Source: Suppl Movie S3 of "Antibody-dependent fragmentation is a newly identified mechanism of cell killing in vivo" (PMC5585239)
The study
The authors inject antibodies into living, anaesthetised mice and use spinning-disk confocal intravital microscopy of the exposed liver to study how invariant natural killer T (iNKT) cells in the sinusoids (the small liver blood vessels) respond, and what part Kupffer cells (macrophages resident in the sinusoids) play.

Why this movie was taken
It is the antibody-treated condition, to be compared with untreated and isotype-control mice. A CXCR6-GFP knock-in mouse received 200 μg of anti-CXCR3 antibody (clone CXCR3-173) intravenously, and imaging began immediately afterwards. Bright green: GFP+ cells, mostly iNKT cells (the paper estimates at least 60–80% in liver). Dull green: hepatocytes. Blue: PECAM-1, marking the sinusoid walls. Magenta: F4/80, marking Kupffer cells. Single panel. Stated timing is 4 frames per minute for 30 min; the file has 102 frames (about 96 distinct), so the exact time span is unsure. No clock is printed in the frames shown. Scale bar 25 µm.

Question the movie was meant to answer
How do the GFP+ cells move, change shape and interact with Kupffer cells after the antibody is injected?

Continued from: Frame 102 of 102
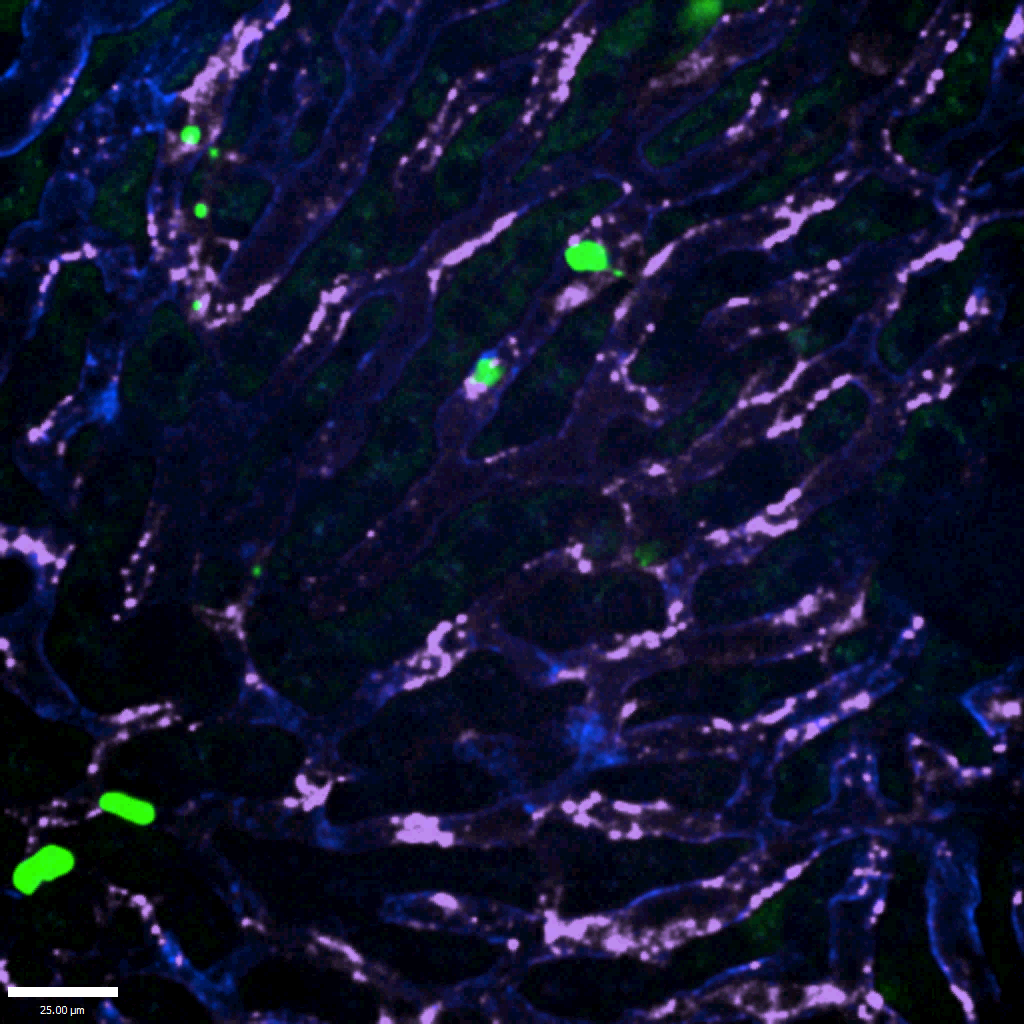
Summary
GFP+ cells, mostly iNKT cells, patrol liver sinusoids and repeatedly meet F4/80+ Kupffer cells fixed along the walls. Times assume 4 frames per minute and are approximate, with a probable recording gap before frame 83. At the start, several cells were stretched, tailed or beaded against Kupffer cells, and two GFP+ specks were already separate. Cells crawled at up to about 15 µm/min and left pieces behind: the lowest cell lost its finger tip (frames 8–9), the upper-left cell shed a beaded tail as two specks (frames 10–16), then parted at a thinning neck (frame 24), leaving a lobe that rounded up on the macrophage. A later lobe beside the lowest cell (frames 41–48) may be a second cell passing out of focus. From about 13 to 20 min (frames 55–82), compact cells kept crawling; the upper-left cell passed back over its lobe without reclaiming it, and another squeezed past a Kupffer process intact. Tissue movement misaligned the channels (frames 79–82), because F4/80 and PECAM-1 are re-imaged only about every fifth and ninth frame. Late motility was about 4 to 8 µm/min, and one cell stayed docked. Several fragments remained on or beside Kupffer cells at the end, about 25 min. Some cells disappeared through flow, focus change or leaving the field.

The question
The movie answers partly. GFP+ cells continue crawling near the basal average of about 10 µm/min reported elsewhere (PMC4438604), stretch, pinch and round up, and make mostly reversible contacts with Kupffer cells. Some leave material behind (frames 8–24), much of which stays on or beside Kupffer cells (frames 70–102). This fits Kupffer cells gripping and stripping GFP+ cells; frames 70–82 show that a cell can pass such a macrophage and leave. General arrest or whole-cell engulfment is not shown. This movie alone cannot show that anti-CXCR3 causes this: imaging began after injection and cells are few. The companion movies help: with deglycosylated antibody no GFP+ piece persisted, and with isotype antibody I saw no clear tearing, which points toward Fc-receptor binding. One movie per condition is weak evidence, and small static GFP+ specks also occur in the untreated movie, so only pieces seen to separate should count. Single-plane imaging cannot separate bound from internalised pieces.

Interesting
1. Clear tearing was confined to roughly the first 6 min; later cells were mostly compact. Kupffer cells may strip antibody-coated membrane until little remains; Fc-receptor-mediated trogocytosis is known from T cells and neutrophils (PMC3777198). I am moderately sure of the timing, unsure of the cause; a speck already on F4/80 signal in frame 1 could be earlier shedding or debris. Test with Fc block, Fc-silent antibody, Kupffer depletion and surface CXCR3 measurements over time.

2. Retained fragments stay GFP+ for many minutes, and two travelled 12–13 µm along Kupffer processes: the shed finger tip (frames 23–35), which then faded, and the first crawler's speck (frames 45–55). They may be surface-bound, or inside compartments not acidic enough to quench GFP. Persistence is fairly certain, location is not. Test with z-stacks, a pH sensor and electron microscopy; a nuclear label would show whether the lobe was a cell.

3. Compact PECAM-1+ patches are faint at frame 61, bright at frame 70, and recur near the same sinusoids through frame 98 while neighbouring walls stay sharp, so focus alone does not explain them. Platelet or leukocyte aggregates, which can carry PECAM-1, or clumped label are possible. Confidence in persistence is moderate, in identity low. Test with CD41 labelling, z-stacks and isotype controls.

